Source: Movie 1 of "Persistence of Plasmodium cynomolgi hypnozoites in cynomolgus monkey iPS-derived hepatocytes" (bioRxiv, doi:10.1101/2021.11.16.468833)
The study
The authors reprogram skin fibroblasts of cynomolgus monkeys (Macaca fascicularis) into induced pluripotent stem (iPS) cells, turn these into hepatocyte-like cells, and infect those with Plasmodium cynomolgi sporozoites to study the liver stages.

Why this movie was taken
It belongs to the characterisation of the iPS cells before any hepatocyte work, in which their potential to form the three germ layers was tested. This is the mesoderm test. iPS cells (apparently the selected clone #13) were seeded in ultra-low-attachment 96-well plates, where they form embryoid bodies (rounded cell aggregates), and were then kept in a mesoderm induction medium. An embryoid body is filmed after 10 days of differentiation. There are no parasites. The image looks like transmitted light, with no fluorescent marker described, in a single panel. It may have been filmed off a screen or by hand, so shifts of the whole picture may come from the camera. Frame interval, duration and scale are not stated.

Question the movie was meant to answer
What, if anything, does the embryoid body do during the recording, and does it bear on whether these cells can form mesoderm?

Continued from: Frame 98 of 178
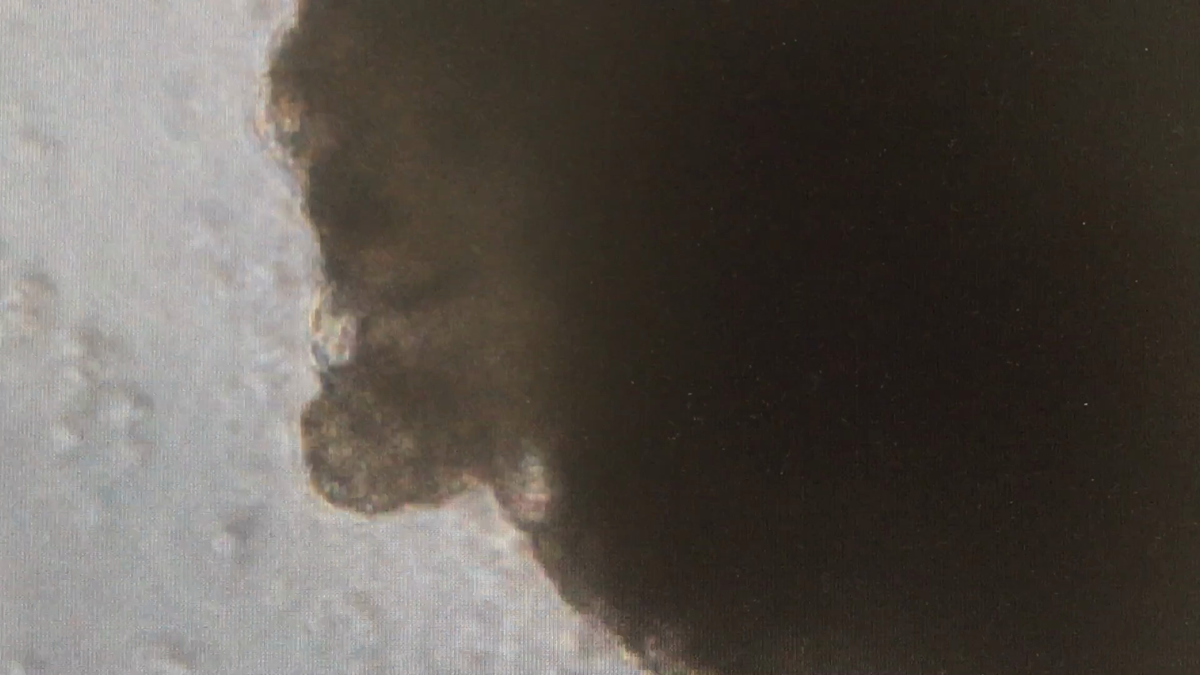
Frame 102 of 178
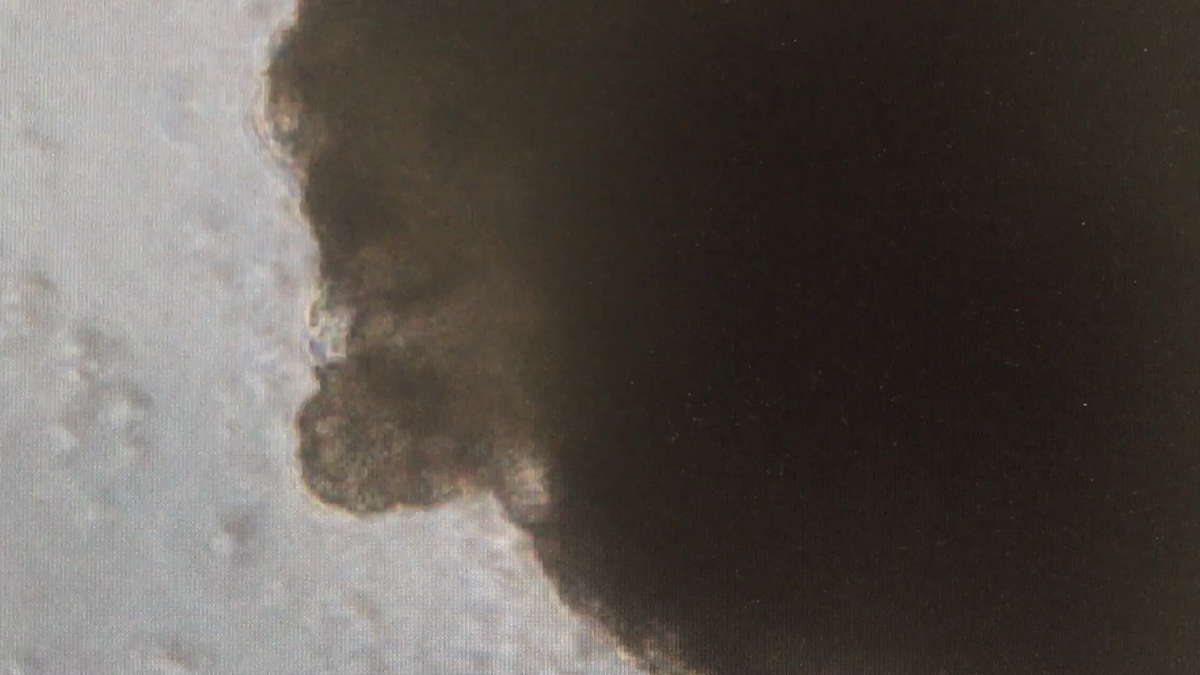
The embryoid body completes the lobe's second recoil as the body reaches its greatest displacement. At frame 100 the lobe takes another outward step, about as large as the one at frame 97, which returns it almost to its resting place relative to the upper rim. In the same step the upper rim, the pocket and the hinge also move, so the whole margin now lies about a twentieth of the lobe's width along from rest, and it stays there through frame 102. The particles in the medium do not share this movement.

The outward steps fall about six and nine frames after the inward pull in both beats, although a slowly refreshing screen limits that timing to a few frames. Local tension on the lobe has probably decayed, with few cross-bridges left there as calcium is cleared. The displacement of the rest of the margin has not decayed, so either other cells are still pulling or the unattached body has been rocked and not yet settled. Two such similar sequences make random settling or fluid motion unlikely and suit coupled, cardiomyocyte-like cells. The return of the whole body is still to come.

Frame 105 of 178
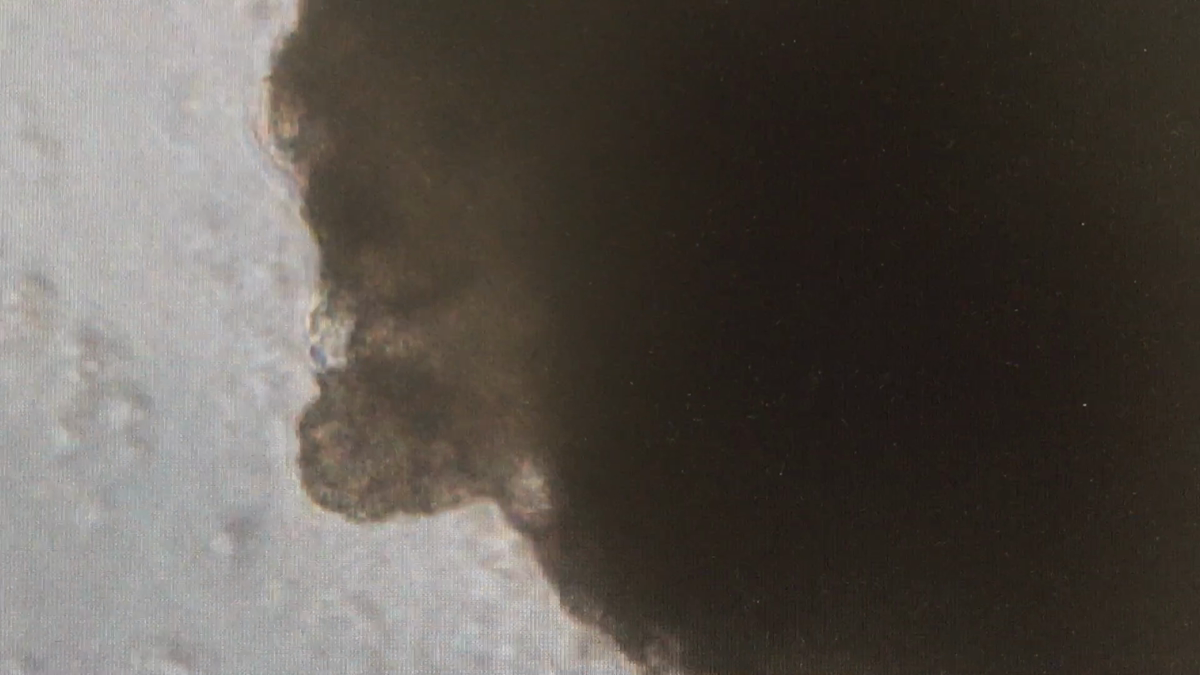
The embryoid body makes the main return of its second beat. In two steps, at frames 103 and 105, the lobe, the pocket, the upper rim and the edge below the cleft slide back together along the margin, undoing about two-thirds of the displacement that began at frame 94. The particles in the medium do not follow, and the lobe keeps its spacing from the upper rim, so the body moves back as a unit.

The return starts about twelve frames after the inward pull, as in the first beat, so both contractions follow the same sequence: a small early shift, the lobe pulled in, the whole margin displaced, the lobe released, then the body returned. Active force has probably mostly gone, with calcium near its resting level, and stretched matrix and junctions are restoring shape, perhaps helped by the aggregate rolling back. Weak residual tension in hidden cells could explain the third that remains. This similarity supports the same coupled, cardiomyocyte-like cells driving both beats, but a steady rhythm still needs a third, perhaps near frame 147 if the interval repeats.

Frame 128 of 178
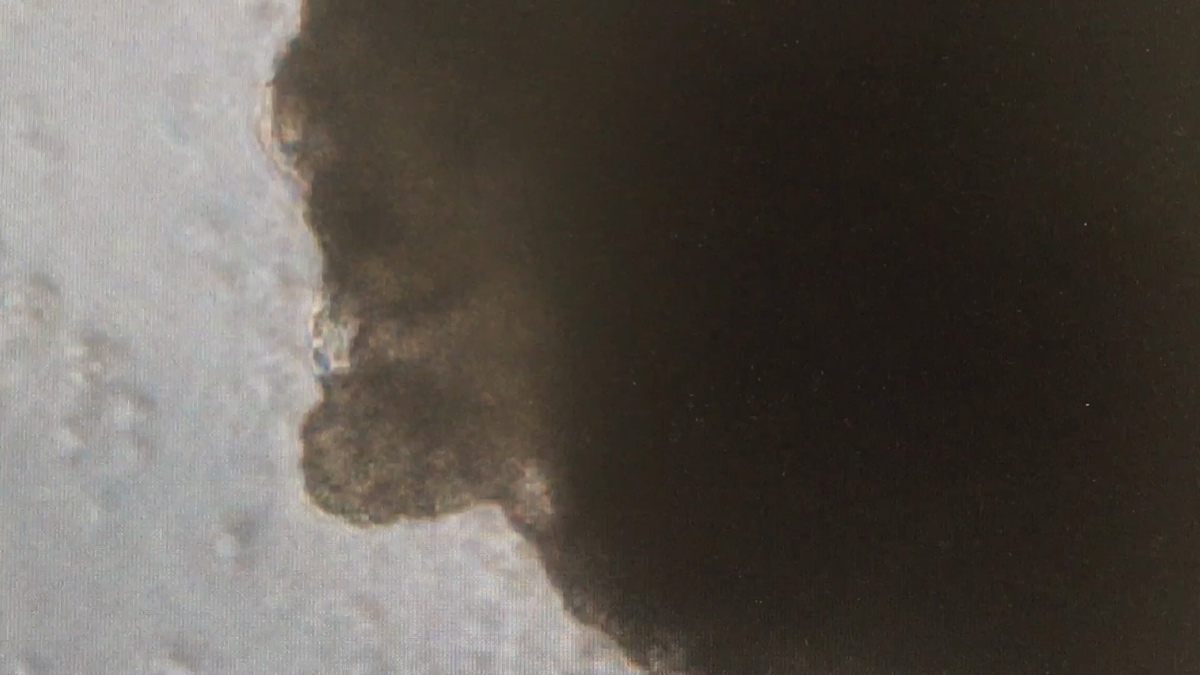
The embryoid body finishes settling and is then at rest again, with no third contraction by frame 128. Over roughly the first ten frames of this stretch the whole margin creeps the last 1% of the lobe's width back relative to the particles in the medium, slowing as it goes, as it did after the first beat. After that the lobe, its cleft and the pocket keep their relative positions and crisp outlines, and the remaining displacement of the lobe's edge is shared by the particles, so it is camera drift rather than renewed pulling.

About 37 frames have passed since the second inward pull, the same delay at which the tissue was quiet after the first. The second pause is therefore at least that long, which argues against a burst of accelerating twitches and is compatible with a repeated cycle of about 56 frames. Cytosolic calcium is probably near its resting level, and pacemaker cells, if present, could be drifting toward threshold without visible force. Stopped or irregular firing would look the same, so regularity still depends on whether the tissue contracts near frame 147.

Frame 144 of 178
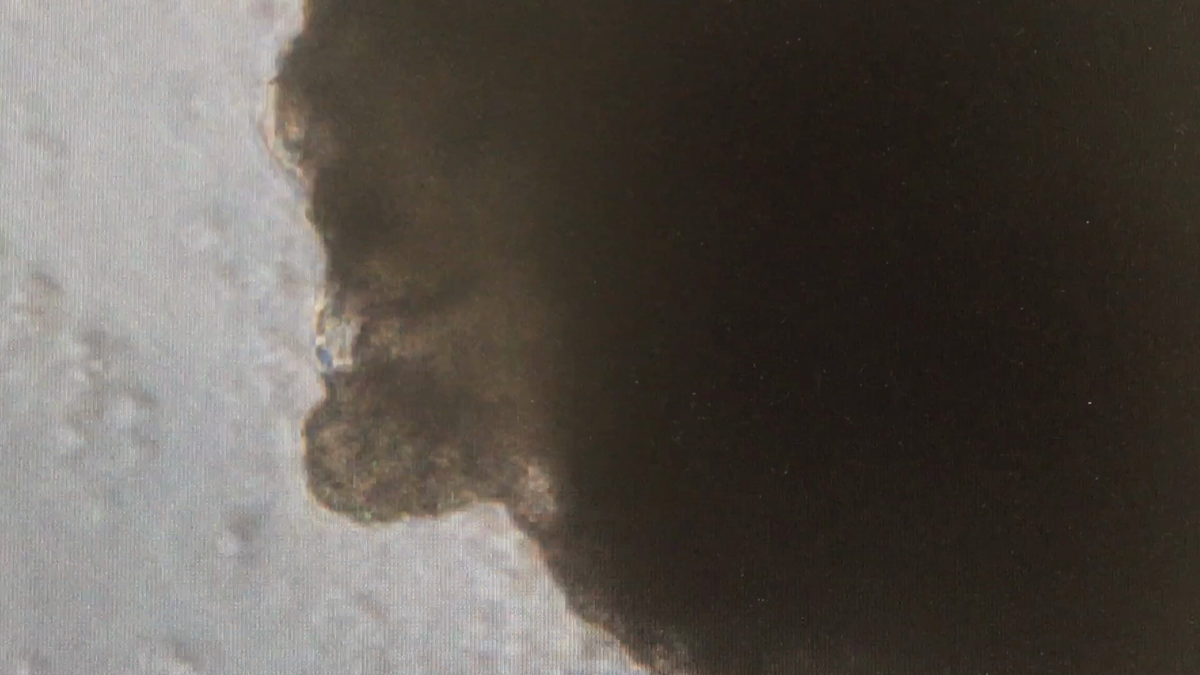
The embryoid body rests through frame 143 and then moves very slightly at frame 144. Until then the lobe, hinge, pocket and upper rim keep their spacing, and their slow common displacement is shared by the particles in the medium, so it is camera drift. At frame 144 the whole margin shifts by about half a percent of the lobe's width while the particles do not, and the cleft does not sharpen. A small common shift of this kind also came about five frames before the inward pull in both earlier beats.

The tissue has now been quiet for nearly the whole first-to-second beat interval. Given the few-frame uncertainty in each onset, a regular rhythm would put the next inward pull at about frames 144 to 150, so this is not a missed beat. The shift is barely larger than the measurement noise, but it may mark the start of the third contraction, with cells out of sight probably already shortening. Electrical events before firing would not move the rim. An inward pull in the next few frames would support steady pacing; prolonged quiet would mean that this shift was chance.

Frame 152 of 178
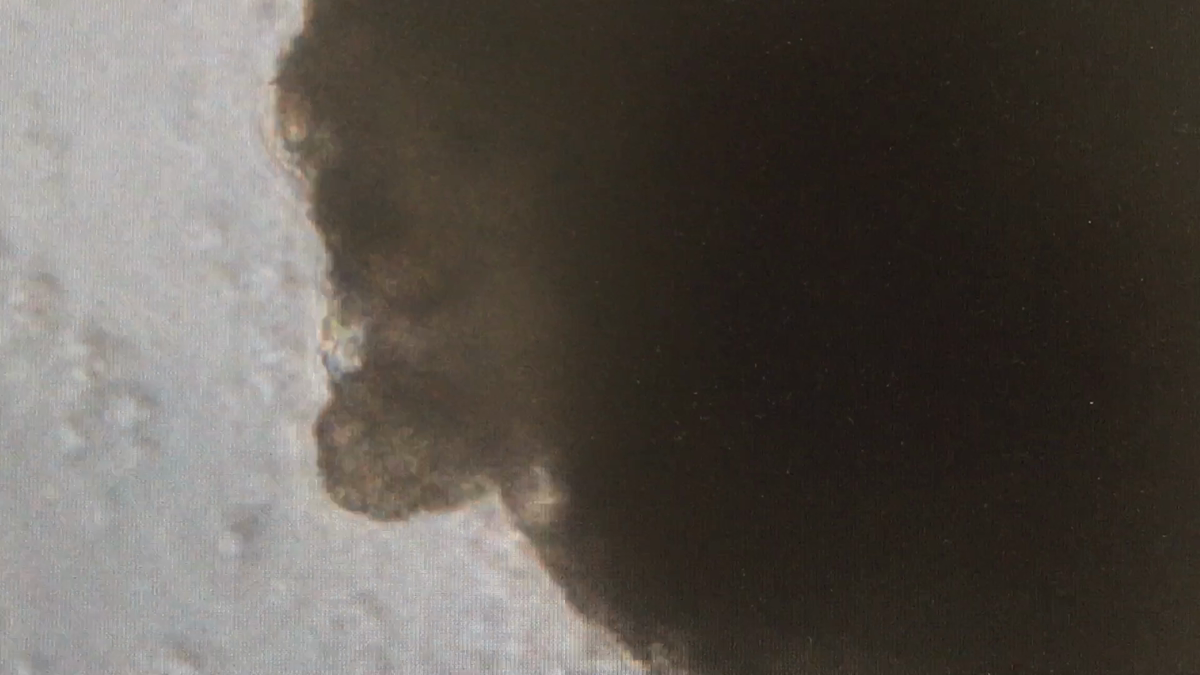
The embryoid body contracts a third time. The small shift of the whole margin seen at frame 144 deepens at frame 147, to a little over 1% of the lobe's width. The tissue starts drawing its lobe toward the core at frame 150 and pulls it fully in by frame 152. The cleft sharpens, the pocket above shifts inward and blurs, and the upper rim moves much less in this pull, while the particles in the medium stay put.

The two beat intervals are about 56 and 60 frames, so the rhythm is repeated, and the difference is only slightly larger than the two to three frames between visible steps. Modest beat-to-beat variation is well documented in spontaneously beating stem-cell-derived cardiomyocytes (PMC6773847), where pacemaker currents and calcium release probably set a variable time to threshold. Pacemaker-like excitation of coupled cardiomyocytes is now the best explanation, supporting mesoderm formation, though without markers the cell type remains inferred.

A small common shift has now preceded all three pulls, so contraction probably begins somewhere out of sight before it reaches the cells that move the lobe. The hinge patch already spreads during this pull, so its change belongs to shortening or tilting rather than to relaxation.

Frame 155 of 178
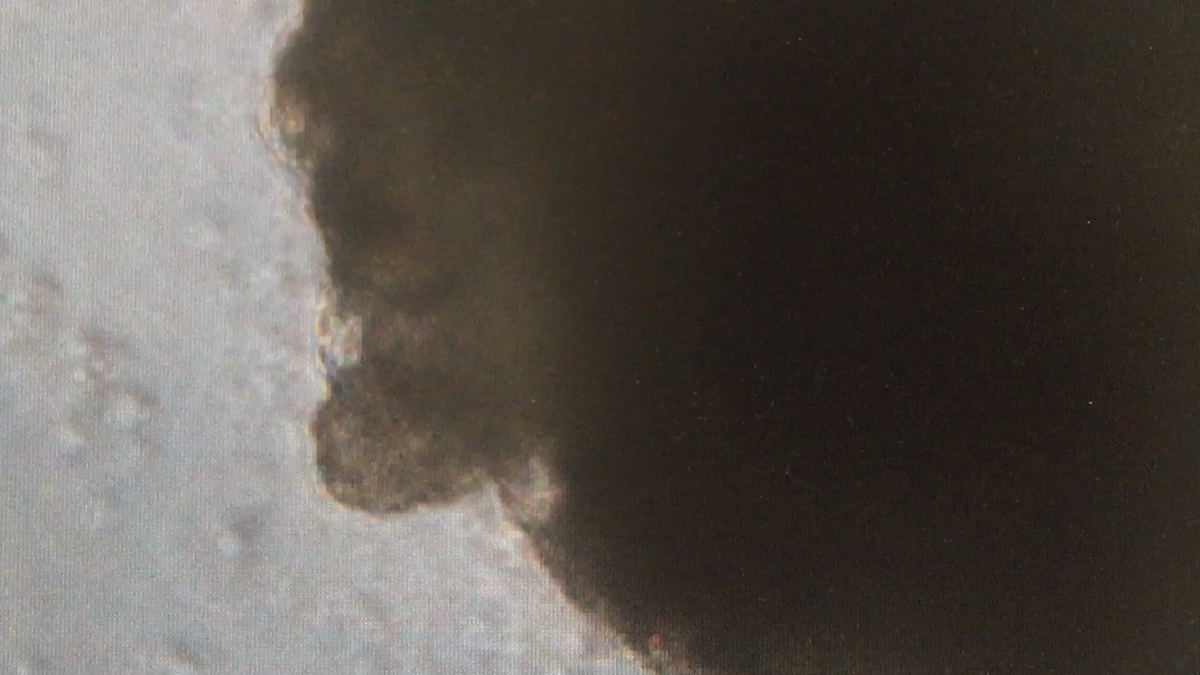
The embryoid body reaches the turning point of its third contraction. The tissue keeps its lobe drawn in through frame 154, and at frame 155 the whole margin slides along itself toward the upper rim: the lobe, the edge below the cleft, the pocket and the upper rim all move by about 2 to 3% of the lobe's width, while the particles in the medium stay put. The hinge patch spreads toward the margin, and the lobe moves slightly outward with the rest but remains drawn in relative to the upper rim.

This slide follows the inward pull by about three frames in all three beats, so it is a reproducible part of the cycle, although a slowly refreshing screen may explain the apparent hold before it. The contraction therefore has at least two mechanical components, a local pull on the lobe and a broader displacement of the body. The second may come from cells recruited later or placed elsewhere, or from the unattached aggregate being rocked by the first. Such repeatable mechanics fit the same coupled, cardiomyocyte-like cells being recruited each time. Full relaxation of this beat has not yet occurred.

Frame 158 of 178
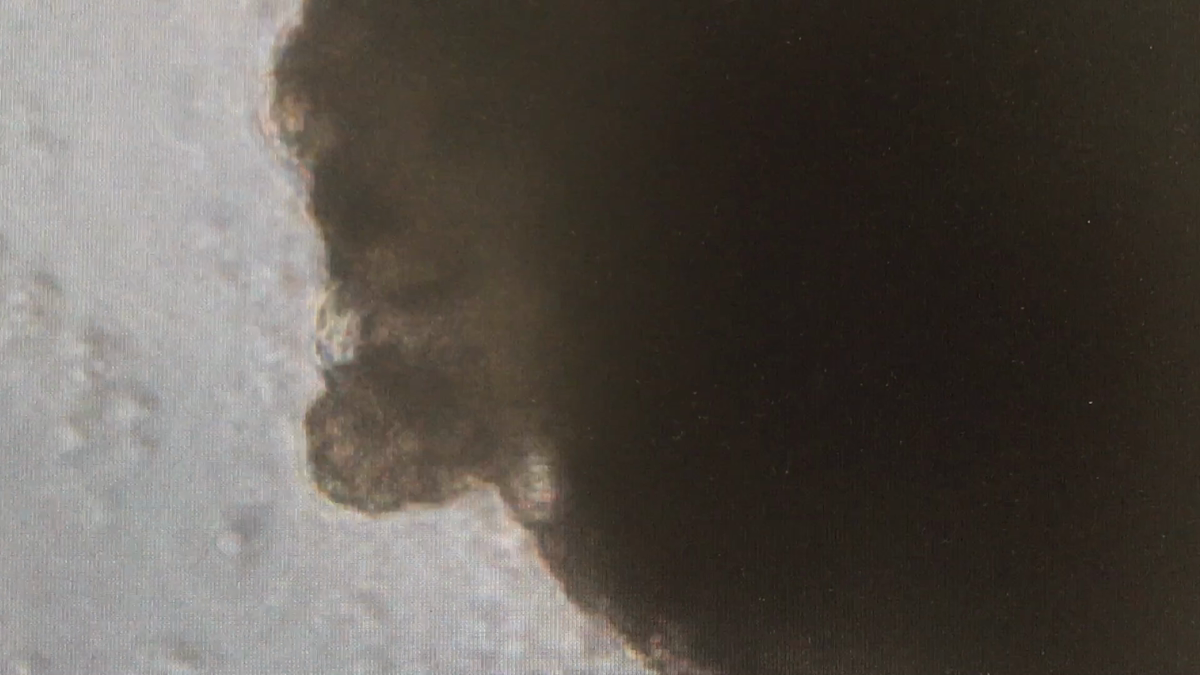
The embryoid body now lets its lobe recoil from the third inward pull. The lobe swings outward from the core at frame 157, undoing most of its inward movement, and holds there at frame 158. The pocket moves outward with it, the cleft beneath loses its sharp point, and the hinge patch draws back into a compact shape. Meanwhile the upper rim and pocket slide further along the margin, and the particles in the medium stay put, so the local deformation is being undone while the body as a whole is still displaced.

This main outward move comes five or six frames after the inward pull in all three beats, within the uncertainty left by stepped screen refresh. Beat spacing varied by a few frames, yet the recoil delay did not detectably change. That would fit a variable pacemaker triggering a more stereotyped contraction, in which calcium is probably being cleared and cross-bridges detach while stretched matrix and junctions push the lobe back. The similar, reversible mechanics further support coupled, cardiomyocyte-like cells. The whole margin has not started back, so recovery is incomplete.

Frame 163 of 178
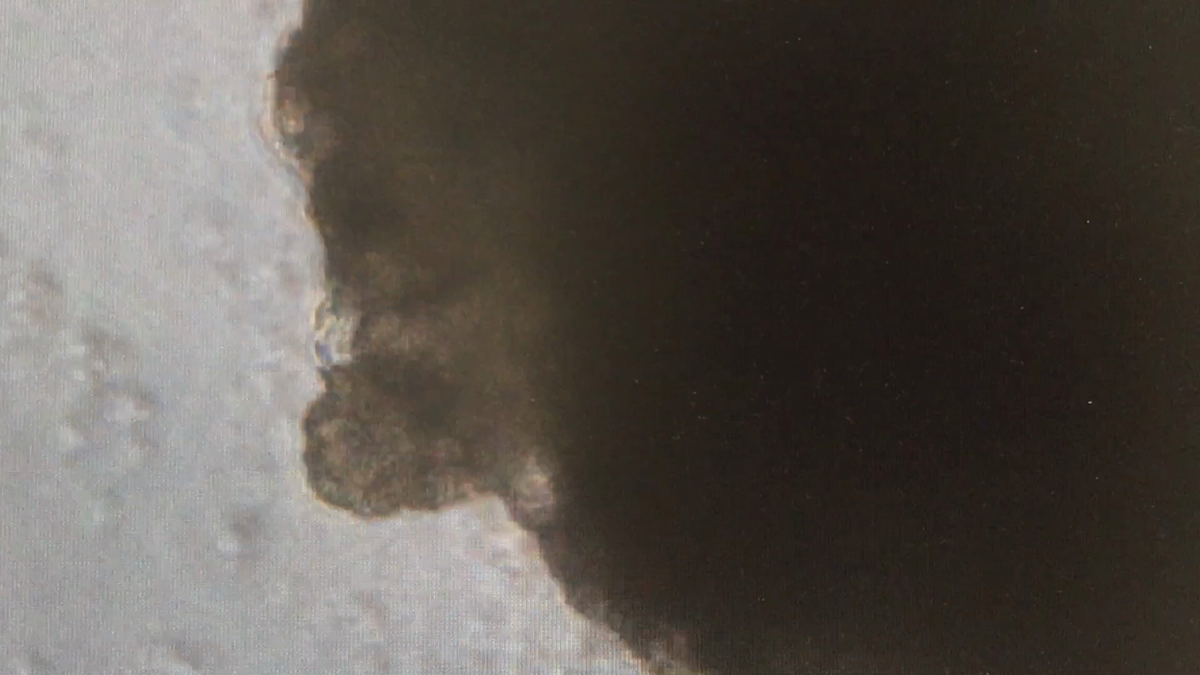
The embryoid body finishes the lobe's third recoil and then begins its main return. At frame 160 the lobe takes a last small step outward while the pocket and upper rim move slightly further along the margin, so the whole edge again lies about a twentieth of the lobe's width from rest. At frame 163 the lobe, the pocket, the upper rim and the edge below the cleft slide back together by almost half of that distance. The particles in the medium hardly move, so this is the body recovering its position.

All three beats have now run in the same order, lobe released and then the whole margin returned, within a few frames of the same delays after the inward pull. Probably calcium is close to resting level and few cross-bridges remain, so stretched matrix and junctions, and perhaps the weight of an unattached aggregate, restore its place. The slightly unequal beat intervals thus seem to reflect variable pacing rather than variable relaxation, fitting coupled, cardiomyocyte-like cells. At the earlier spacing, a fourth beat would fall after the recording ends.

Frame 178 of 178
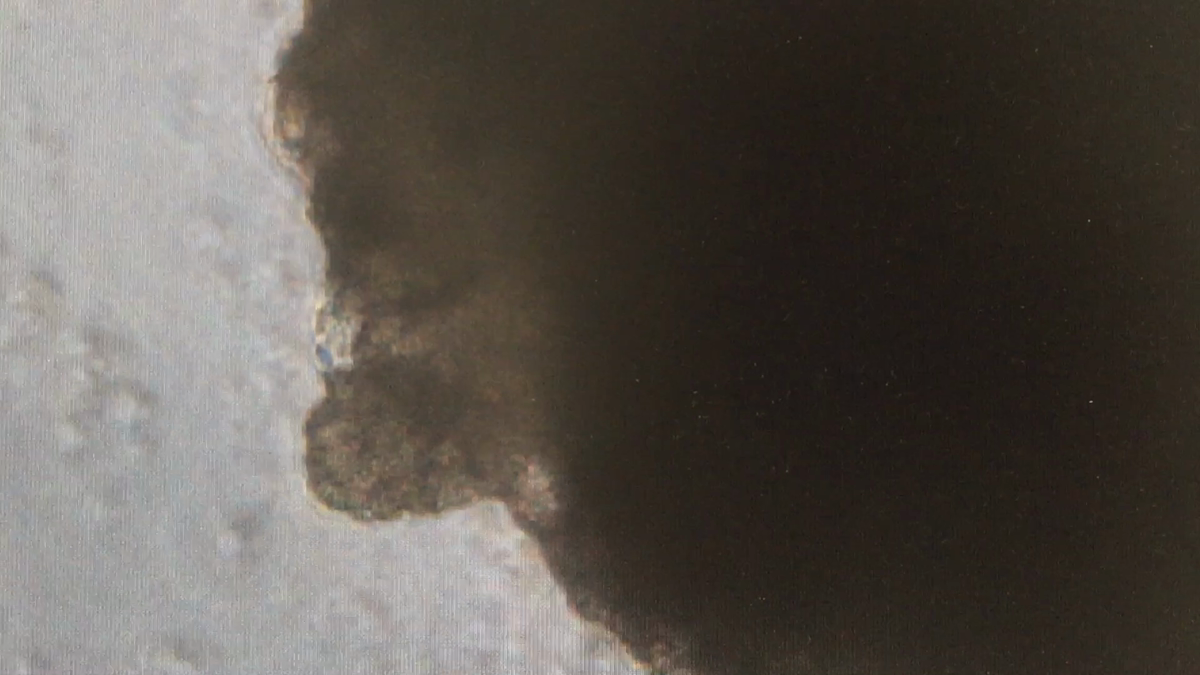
The embryoid body settles back toward rest after its third beat, and the recording ends with no fourth. The whole margin, upper rim included, makes another step back at frame 166 and then creeps the rest of the way at a falling rate, to within about 1% of the lobe's width of its resting position. The particles in the medium move only with camera drift. This is the same decaying tail that closed the first two beats, with stretched matrix probably restoring shape at low calcium.

The missing fourth beat is uninformative, since the earlier spacing would place it well after frame 178.

The movie therefore answers its question: this tissue contracts spontaneously, three times at intervals of about 56 and 60 frames, reversibly and in the same sequence each time. Cardiomyocytes are the likeliest source, supporting mesoderm potential. Skeletal or smooth muscle would also usually be mesodermal, so that conclusion depends little on the exact muscle type. One body without markers cannot show identity, efficiency or true beat rate.

